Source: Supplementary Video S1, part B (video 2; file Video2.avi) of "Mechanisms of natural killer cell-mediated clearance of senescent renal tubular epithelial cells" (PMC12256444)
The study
The authors co-culture mouse primary renal tubular epithelial cells (PTEC), either made senescent by 10 Gray gamma-irradiation plus prolonged culture or left as short-term, non-irradiated controls, with natural killer (NK) cells from mouse spleen, and study how the two cell types interact.

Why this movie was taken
It is one of a pair of live recordings, one with senescent and one with non-senescent PTEC. By its number this file should be the senescent co-culture, but nothing in the frames confirms this. Green: NK cells (GFP). Red: PTEC (called RFP+ in the caption; the methods mention GFP/CFP imaging, so red may be a display colour). Single field; the upper-left inset enlarges the green-boxed area. Zeiss 980 microscope, one picture every 3 min, started after NK cells were added. Total duration is given as 7 h in the methods and 8 h elsewhere; the file has 116 frames. No clock or scale bar is visible.

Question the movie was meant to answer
How do the number and distribution of NK cells, and their position relative to the PTEC, behave over several hours of co-culture?

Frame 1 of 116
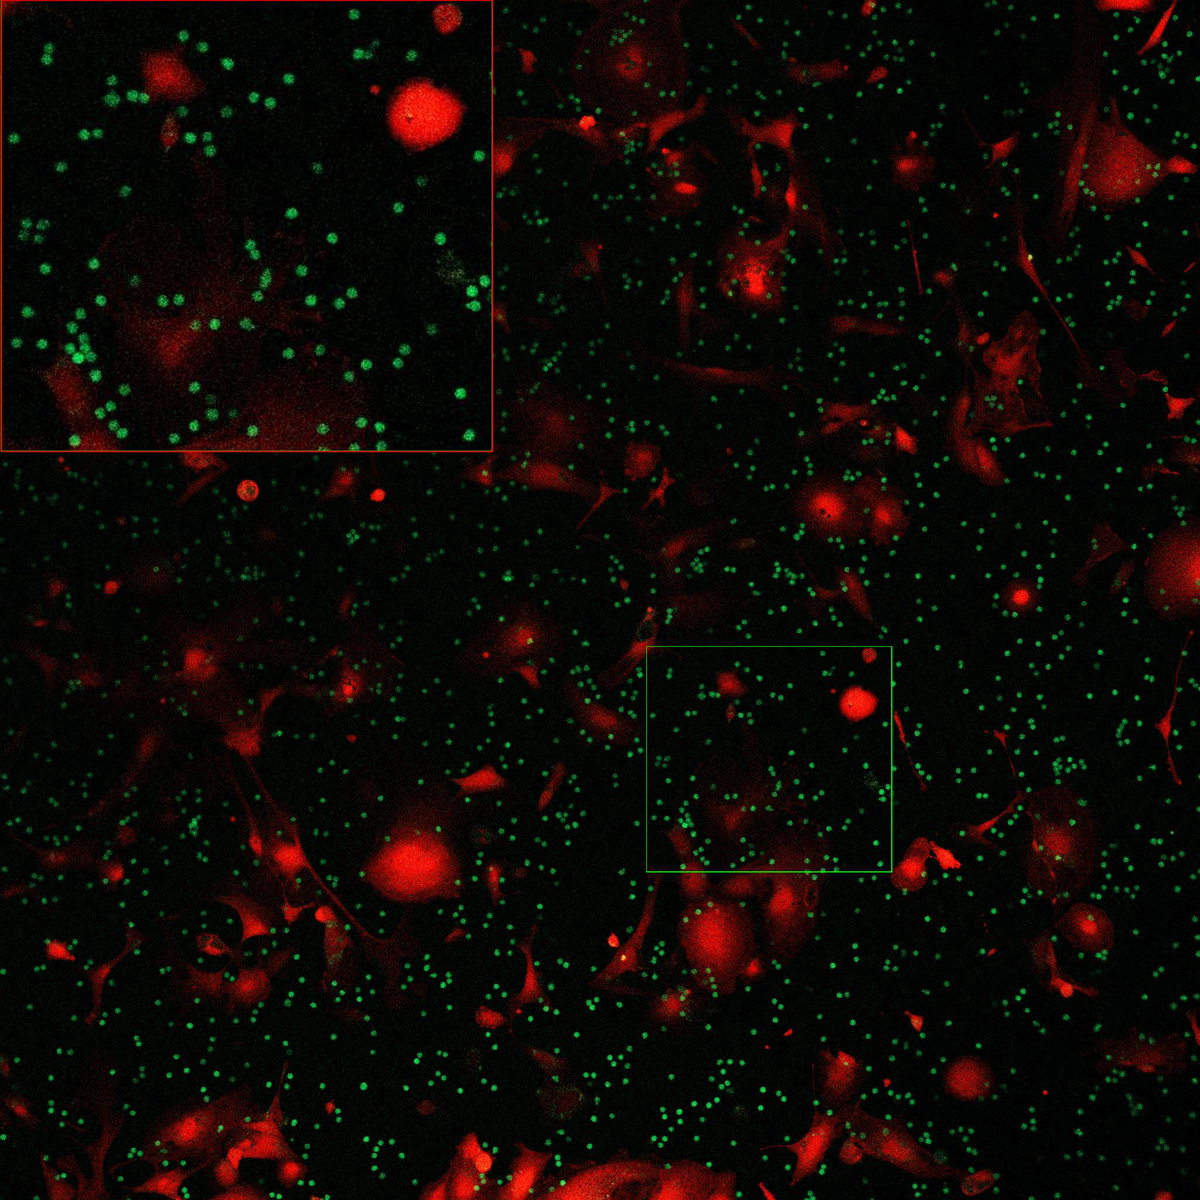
This co-culture pairs renal tubular epithelial cells (PTEC) with splenic natural killer cells, which patrol for stressed targets and spare healthy ones. An NK cell crawls over a target and weighs activating against inhibitory ligands; if activation wins, it forms a synapse and releases perforin and granzymes. In other systems, senescent cells often display NKG2D ligands, which NK cells need to kill them efficiently [PMC4789586]. The experiment asks whether NK cells gather on the PTEC, stay there, or change in number over hours.

At the start, the NK cells are probably newly settled and not yet organised around targets. About 1,600 small GFP-positive cells lie scattered almost at random as singles, pairs and a few small groups. They are if anything sparser over PTEC than over bare substrate, perhaps because those riding on thicker cells lie out of focus. Most are round, without the elongated shape of a crawling lymphocyte, though one frame cannot show whether they move.

The PTEC form a sparse, broken layer of thin spindle cells, compact bright cells and very broad, flat ones whose faint signal suggests thin cytoplasm. Such enlarged, flattened cells fit senescence but do not prove it. A few bright, rounded PTEC may be loosely attached or already dying, so rounding alone cannot later be credited to NK attack.

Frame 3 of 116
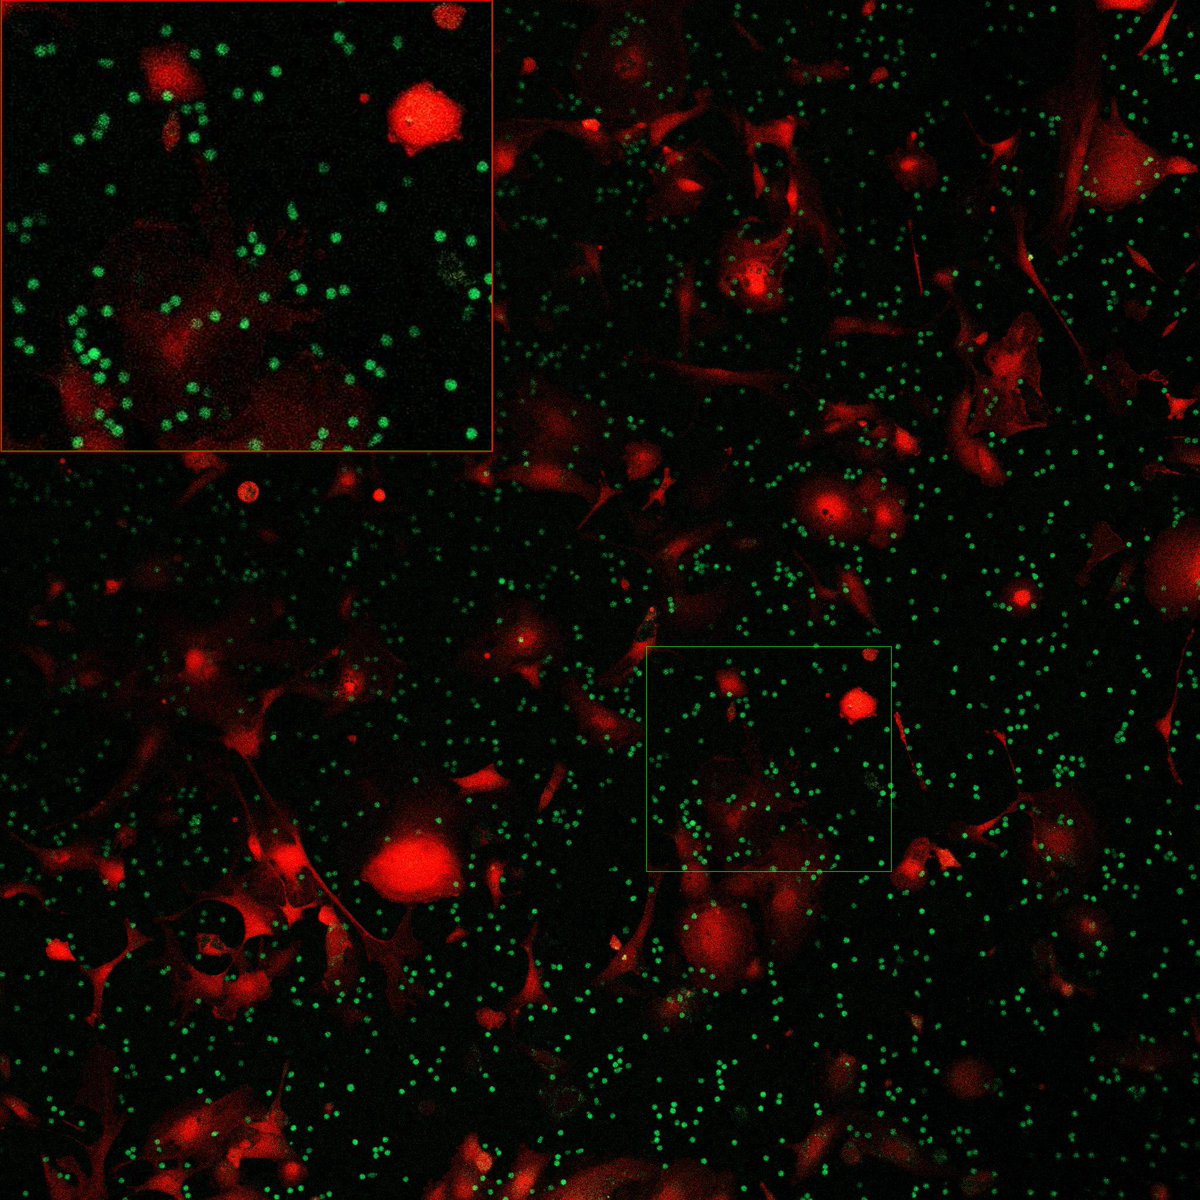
The NK cells are already shifting position but have not yet gathered on targets. Over about 6 min, neighbouring NK cells in the enlarged area appear to move by different amounts and in different directions: some by one to two cell diameters, while one hardly moves. They stay round rather than polarised. A small RFP-positive fragment beside the bright PTEC moves about as far, so loose settling or medium flow could account for much of this, and crawling is not yet proven. Numbers and spread look much the same, over PTEC and bare substrate alike.

That bright PTEC turns from a smooth outline to one with several short, pointed projections. They may be membrane blebs or small adhesive protrusions, but a focus shift, which also sharpens some PTEC and dims others, could simply have brought its attached edge into view. No NK cell is visibly touching it, so nothing here points to NK attack.

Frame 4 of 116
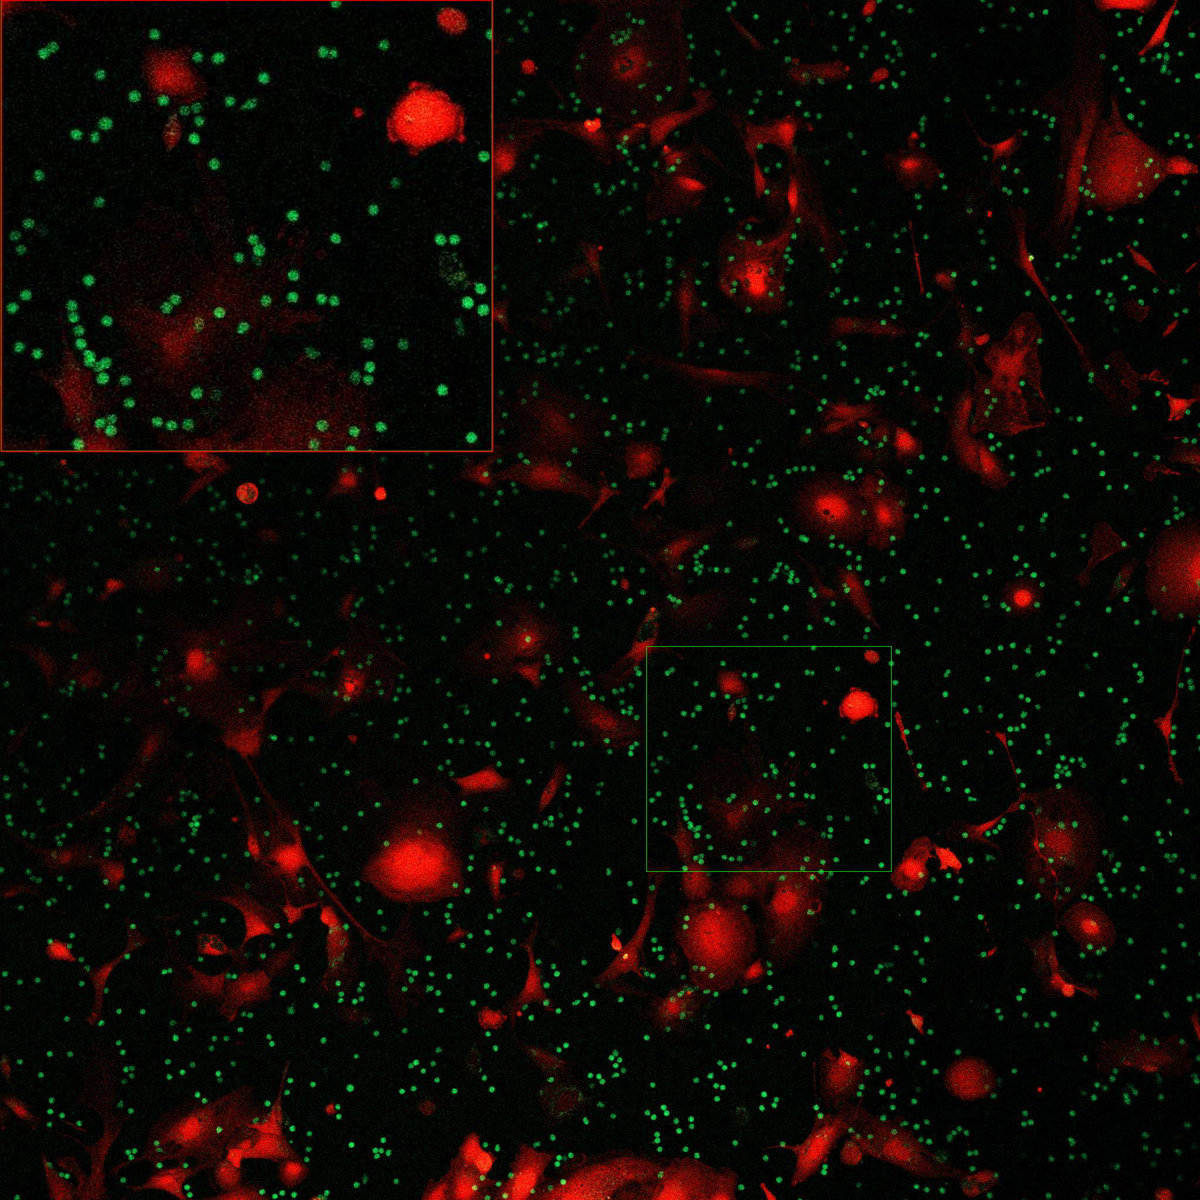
The bright PTEC in the enlarged area is probably remodelling its surface while its body stays anchored. In 3 min its short points give way to a knob at the top and thin crescent-shaped flaps along both sides, while the main body keeps its size and place. Changes this local and fast fit blebbing or ruffling, in which actomyosin pressure or actin growth pushes membrane outward. Focus, still shifting slightly, now explains less of it, but the two cannot be fully separated. Blebbing can accompany stress, early death or spreading, and no NK cell visibly touches this PTEC, so contact-dependent killing is unsupported.

The NK cells remain round and dispersed, with no clear change in number. One moves about 1.5 diameters to sit beside a nearly stationary neighbour on bare substrate, while others move in different directions. That argues against uniform flow and is compatible with slow crawling, though loose cells could also roll. The pairing may be chance.

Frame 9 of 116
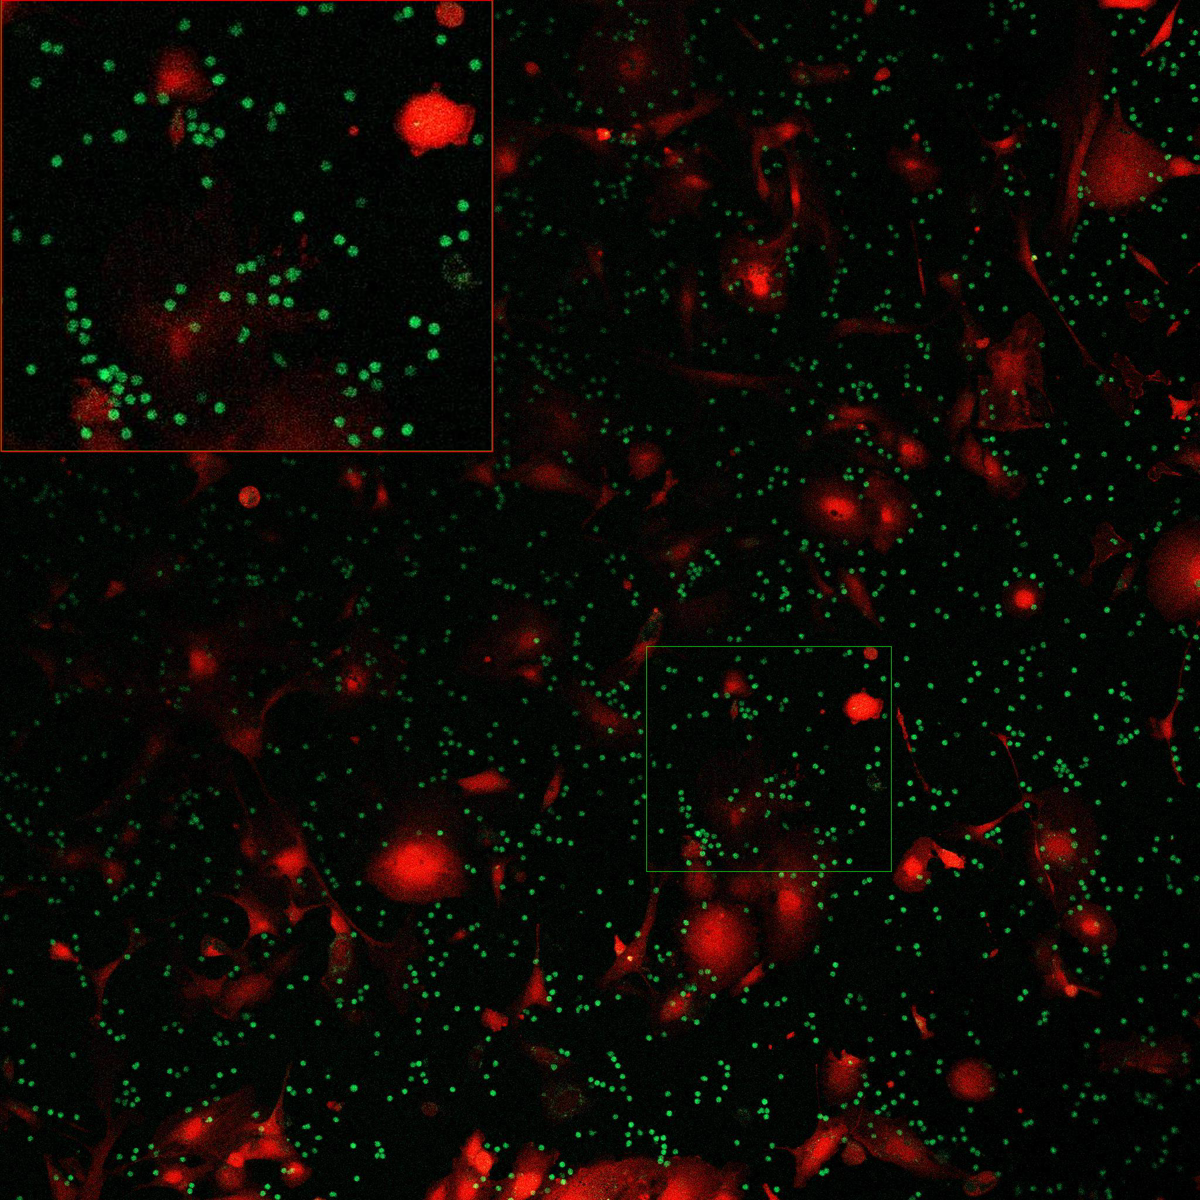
Some NK cells are beginning to collect locally. Over 15 min, the loose arc beside a small PTEC in the enlarged area tightens into a cluster, with several NK cells at or over its edge, and another small group forms near a thin PTEC. This could be early adhesion to targets or to other NK cells, but convection could also sweep loose cells together: the RFP-positive fragment still moves by more than one NK diameter. Elsewhere the NK cells stay round and scattered, with no clear change in number.

The clustered PTEC becomes more compact as NK cells gather. It may be contracting or losing adhesion, but proximity alone does not show an NK effect.

The bright PTEC now replaces its side flaps with a broad lobe on one flank and shifts slightly that way. Continued actomyosin-driven remodelling or early spreading would fit. An NK cell now lies very close to the lobe, but no synapse is resolved, and the remodelling began before this approach.

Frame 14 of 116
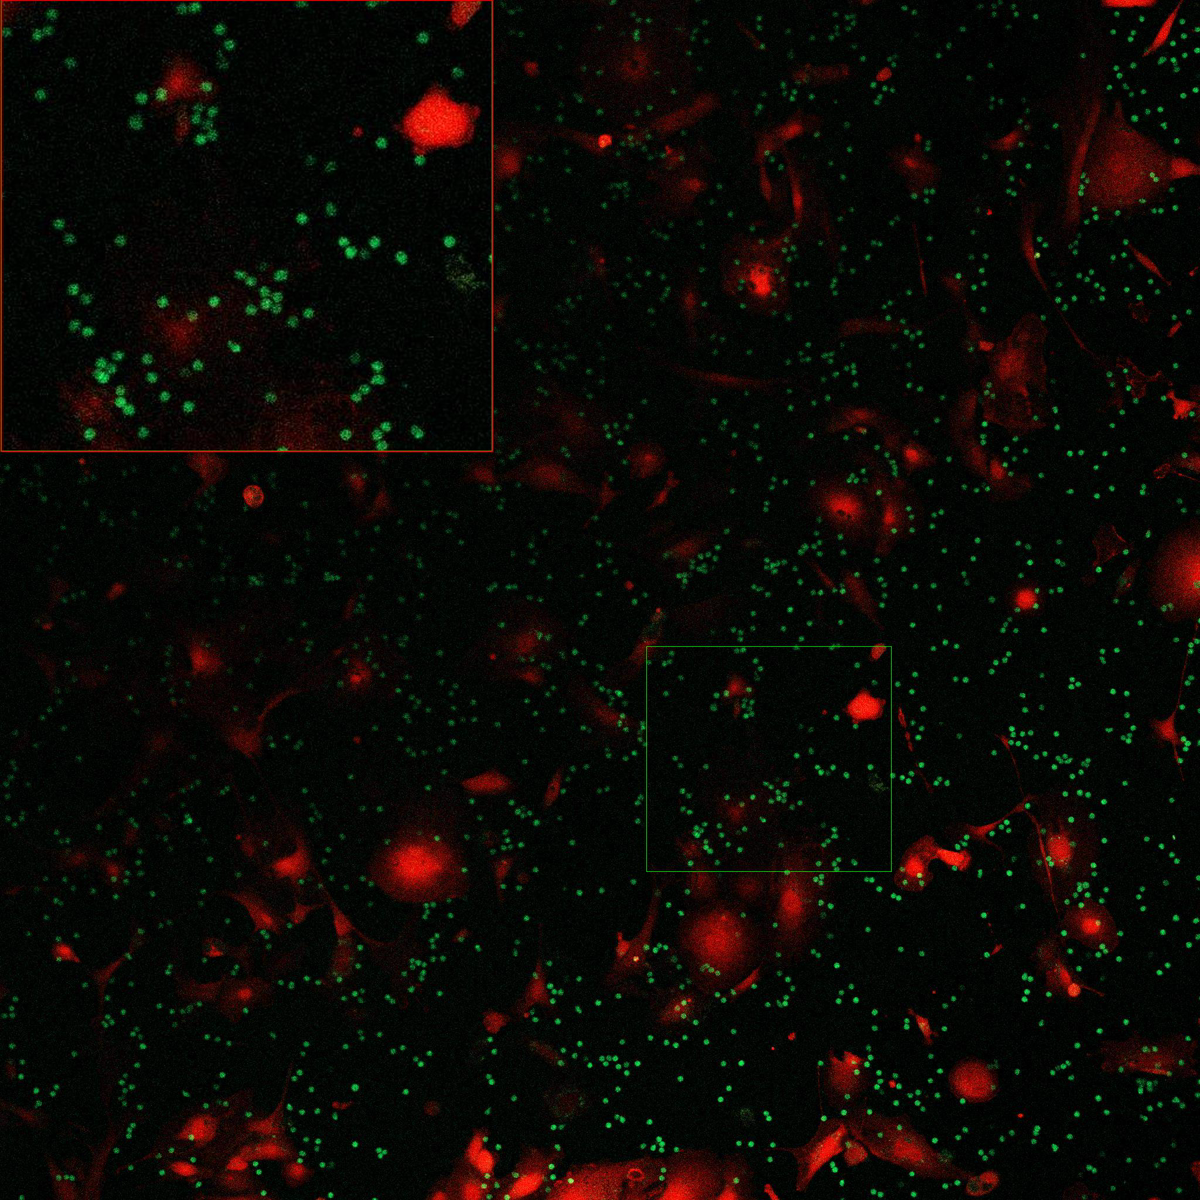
NK cells are sorting from a loose scatter into small groups, probably by repeated collision and adhesion, either to each other or to PTEC surfaces. Over 15 min in the enlarged area, NK cells near the edge of a broad, faint PTEC draw into a tighter knot, and dispersed cells near another flat PTEC close up. The earlier cluster at the small PTEC persists, though its members rearrange. Other NK cells travel several diameters while the RFP-positive fragment barely shifts, which favours crawling unless the fragment has stuck down. The NK cells also share a net drift of rather more than one cell diameter, so bulk flow probably still contributes. Groups also form over bare substrate, so target attraction is not established.

The bright PTEC replaces its broad lobe with pointed corners, fitting cortical remodelling or early spreading with local anchorage. The NK cell near the old lobe has gone, and another now abuts a lower projection. Any encounter so far looks brief, and the PTEC stays bright and intact, so there is no sign of killing.

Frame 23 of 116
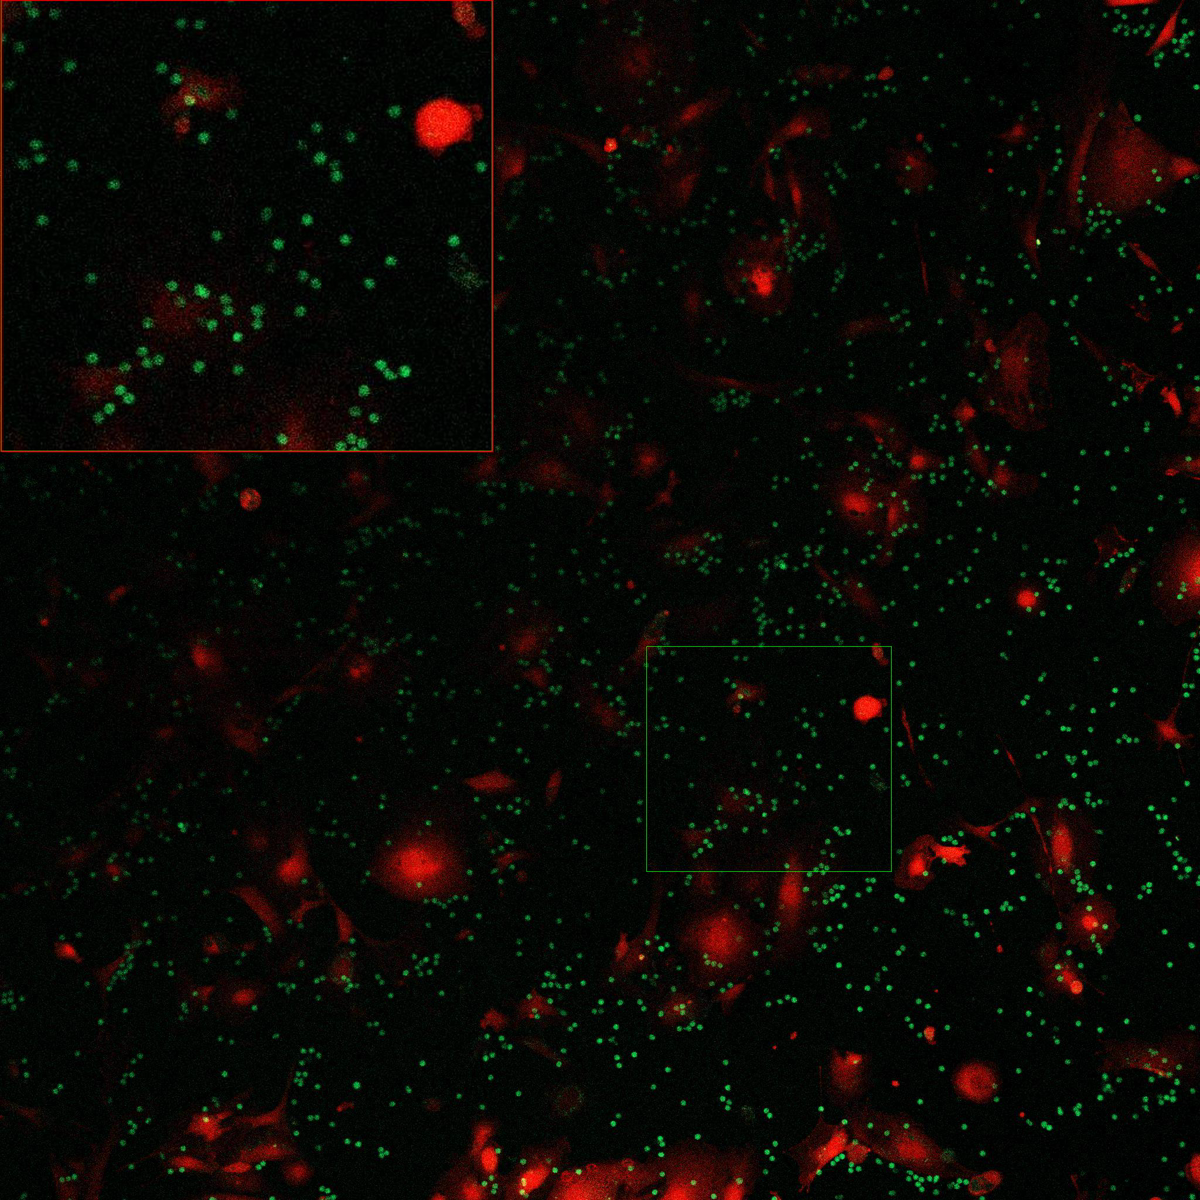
NK cells are forming and breaking contacts rather than building up steadily around PTEC. In the enlarged area, the NK cells by the small PTEC loosen over 27 min into an open ring of about eight, while that PTEC flattens again into a broader, fainter cell, so its earlier compaction was reversible. The group below a second small PTEC scatters and one or two of its members come to lie on that cell. The knot by the broad PTEC first stretches into a chain, then loosens as several members come to lie over or beside it. This turnover fits weak adhesion and probing, since no lasting synapse is resolved. Visible NK number dips by under a tenth, but the whole field also dims, so focus may hide some. The RFP-positive fragment has left its place beside the bright PTEC, so it was probably not stuck down, and passive drift remains possible.

The bright PTEC pulls in its corners and its outline shrinks by about a fifth, keeping a bleb-like bulge and a small lower projection. That points to cortical contraction or weakening adhesion, and makes my earlier suggestion of spreading less likely. The NK cell at its lower projection has gone and its signal remains bright, so NK killing is not shown.

